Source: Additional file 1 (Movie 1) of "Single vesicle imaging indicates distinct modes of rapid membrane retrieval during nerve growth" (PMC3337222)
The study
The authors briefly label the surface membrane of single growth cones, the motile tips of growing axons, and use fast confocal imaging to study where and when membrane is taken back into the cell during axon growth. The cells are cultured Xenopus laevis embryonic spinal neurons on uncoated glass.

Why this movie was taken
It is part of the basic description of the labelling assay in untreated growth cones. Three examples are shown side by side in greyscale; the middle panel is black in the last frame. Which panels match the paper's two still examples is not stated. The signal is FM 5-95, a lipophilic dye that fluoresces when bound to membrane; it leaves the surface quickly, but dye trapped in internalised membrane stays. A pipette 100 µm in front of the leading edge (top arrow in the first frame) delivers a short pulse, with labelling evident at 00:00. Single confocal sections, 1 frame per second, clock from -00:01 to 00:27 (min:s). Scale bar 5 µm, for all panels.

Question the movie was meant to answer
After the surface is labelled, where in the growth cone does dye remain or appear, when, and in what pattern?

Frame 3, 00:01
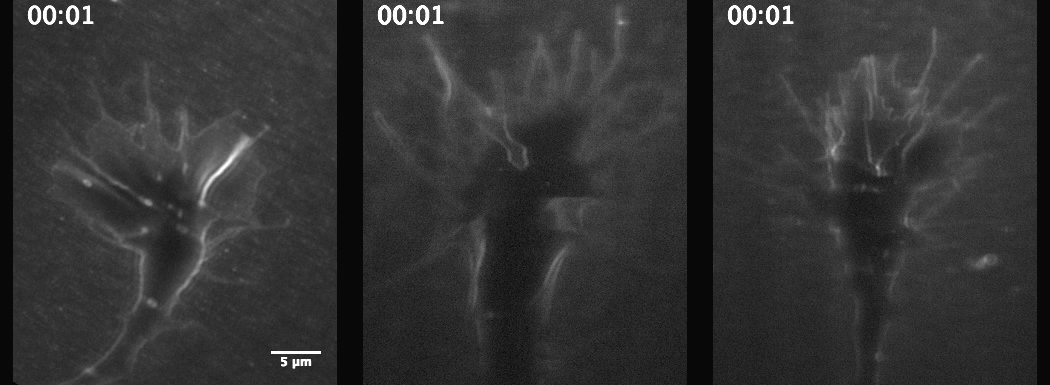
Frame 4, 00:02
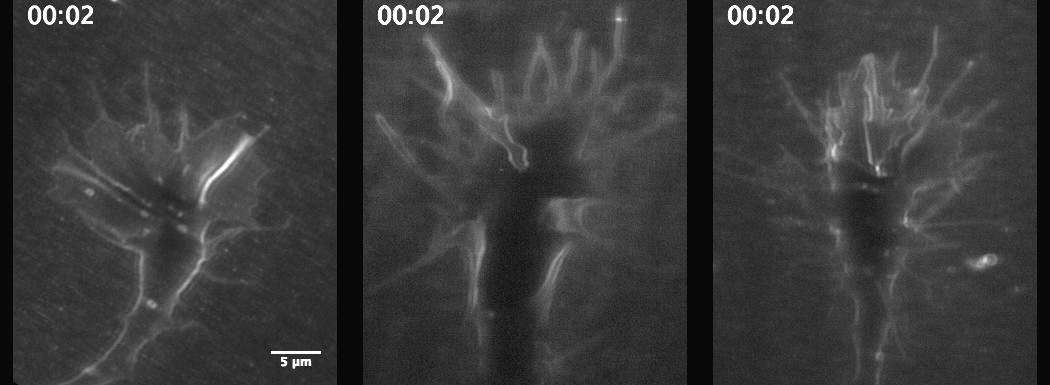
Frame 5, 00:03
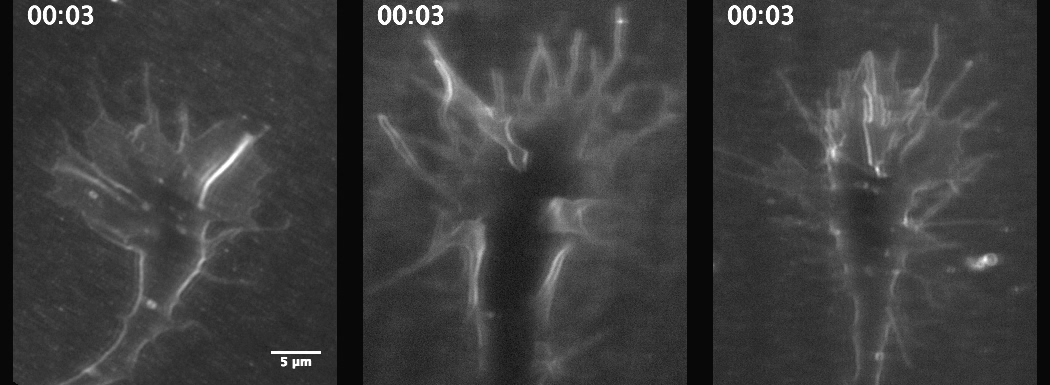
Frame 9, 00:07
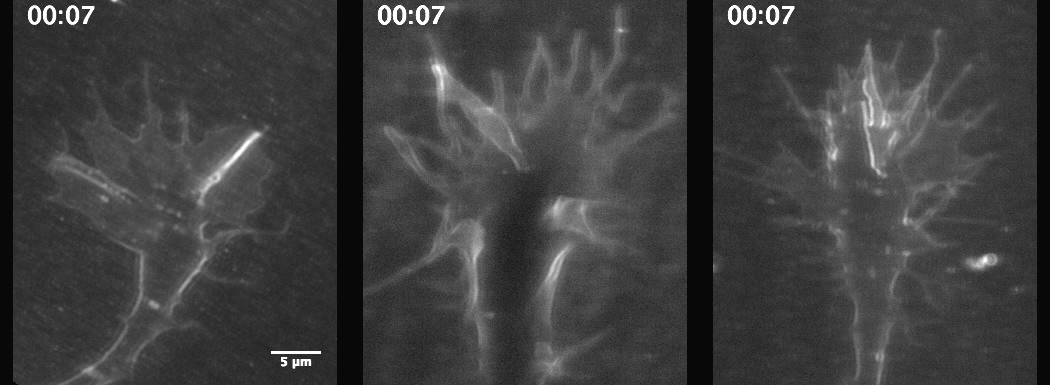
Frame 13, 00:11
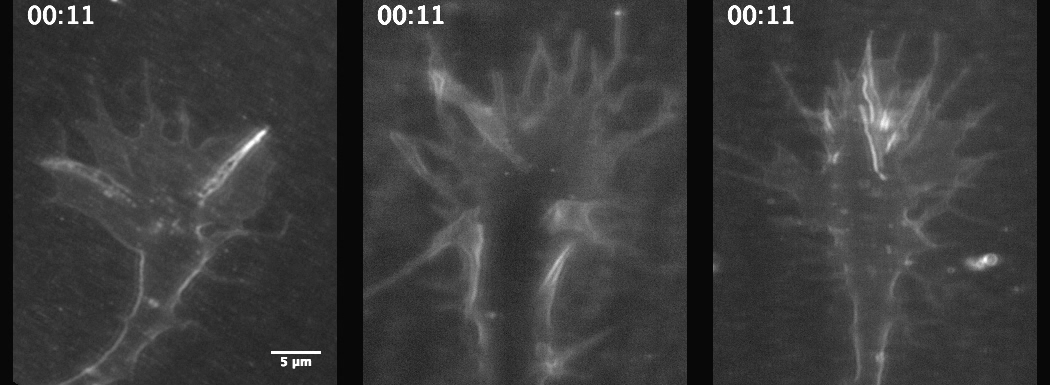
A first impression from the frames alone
Processes carrying folds extend at their outer ends while the same folds break up at their inner ends. Frames: the left ridge's outer end advances about 3 µm (00:01-00:17), and the opposite side fold also reaches outward by roughly 1-2 µm before breaking into puncta. In the right growth cone, the fold-bearing leading process lengthens by roughly 4 µm between 00:01 and 00:27, while neighbouring filopodia move little. The right-hand extension is not in the notes. The middle growth cone is a counterexample, because its bright outer fold withdraws. Inference: protrusion and bulk retrieval may be coupled along one radial unit, with folds acting as a membrane reserve or with actin pushing outward as membrane is removed at the base. Three processes in two cells are too few to establish a link.

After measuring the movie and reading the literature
Growth cone fingers lengthen with or without folds
Some processes on these nerve growth cones lengthen by a few micrometres while a membrane fold on them breaks into vesicles, but 9 of 14 processes without such folds lengthened by at least 1 µm too, so these few movies give no evidence that the two events are linked, although they are too few to rule it out.

No test of cause was possible: there is no actin signal, no block of retrieval and no z-stack. What can be checked is whether fold-bearing processes extend, and whether they do so more than others.

Both movements are seen. Two folds, the left ridge and the right inner fold, fragment from their inner ends outward, the paper's own result, with Figure 2 showing the left and middle cells. The right leading process lengthens by at least 3.4 µm and the opposite left fold by 1.7 µm. The left ridge is less simple. Its bright end advances 2.7 µm, but along a stub present from the first labelled frames; the outer edge on that axis gains 0.8 µm. A thin filopodium then grows about 3 µm upward from the tip while the ridge is fragmenting. The middle cell's bright outer fold withdraws about 4 µm.

The claim that neighbours move little fails for 3 of 5 fold-free filopodia in the right cone; the two flanking ones gain 3.8 and 2.5 µm.

Across six cells, 4 or 5 of 7 fold-bearing and 9 of 14 fold-free processes extend by at least 1 µm, depending on whether the late left filopodium counts (P = 0.77 to 0.82). The within-cell difference averages -0.15 µm, with an interval of -3.2 to +2.6. Scoring matters: two retracting processes, in Movies 6 and 8, are doubtful as dorsal ridges, and Figure 9A shows the Movie 8 structure is a tubule. Keeping only clear ridges, 5 of 6 extend (P = 0.48), or 5 of 5 if the middle one is left out (P = 0.16). That trend goes against my reading and is too small to settle anything. Several tips were read from kymographs, classes were scored by eye, and tips in a cell are not independent.

Timing was measured on one tip: the right leading process was already extending before its fold fragmented, without a clear step afterwards. That weighs against breakup starting the extension there.

The best explanation is coincidence of two ordinary behaviours, filopodial protrusion and the known breakup of dorsal ridges (about 70%). Coupling stays possible (about 15%), and so does shared position at the front of the cone. Settling into the focal plane may contribute on the left. The source relates uptake to outgrowth per culture (Figure 13) and leaves mechanism open. HeLa work links protrusion endocytosis to low membrane tension. What is left as new is a small tip-tracking comparison that supports no link.

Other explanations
(a) Coupling of extension and fold retrieval, or folds as a membrane reserve (about 15%). For: 5 of 5 clear ridges outside the middle panel extend; the late left filopodium grows during breakup. Against: the middle ridge withdraws about 4 µm; 9 of 14 fold-free processes extend; the right lead (1 of 1 timed) moves before breakup with no clear step. 
(b) Position: folds and extension both favour the front of the cone (about 10% as the reason for the strict-ridge trend). The two flanking fold-free neighbours in the right cone fit it; not tested across cells. 
(c) Processes settling into the single optical section (about 5% as the main cause overall; more plausible for the left ridge, where the stub is dim at first). The Fig 2 legend says peripheral filopodia lie slightly below the dorsal focal plane, and Fig 4A shows one filopodium leaving the plane. Cannot be excluded without z. 
(d) Slow dye arrival: panel mean peaks at frames 6-8 while tips go on moving, so not the main cause. Drift is about 0.1 µm: rejected.

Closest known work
Nearest, opened: PMC3337222 (source). Same folds and inside-out vesiculation, and bulk uptake correlates with outgrowth; left over is only per-process tip tracking, which came out inconclusive to negative. PMC5358338 (passages opened): in HeLa cells, reduced membrane tension induces GRAF1/Rab8 endocytosis at protrusions; same general link of retrieval and protrusion, other cell, no dorsal folds. Not opened, search openings only: PMC3728925 (spreading cells use membrane reservoirs); PMC5626553 and PMC11006392 (filopodial dynamics measurement).

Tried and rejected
Fixed-threshold tips failed on dim tips. The gradient tracker lost S2 lead, S4 left2, S6 right and the left ridge bright end; kymograph readings replaced them. Uncorrected, it gives P=1.0. S2 filopodium '262' was dropped (static speck). S6 central process was left out because it curls. A check's automatic bright-end rows failed for the middle outer process and late left filopodium, so those two are readings. My first draft said the left process gained only 0.8 µm and omitted the later filopodium: corrected. It also called the left bright end's stop evidence against coupling; withdrawn, since the process goes on extending by that filopodium. Searches in checks showed no per-process test in the titles and openings returned.

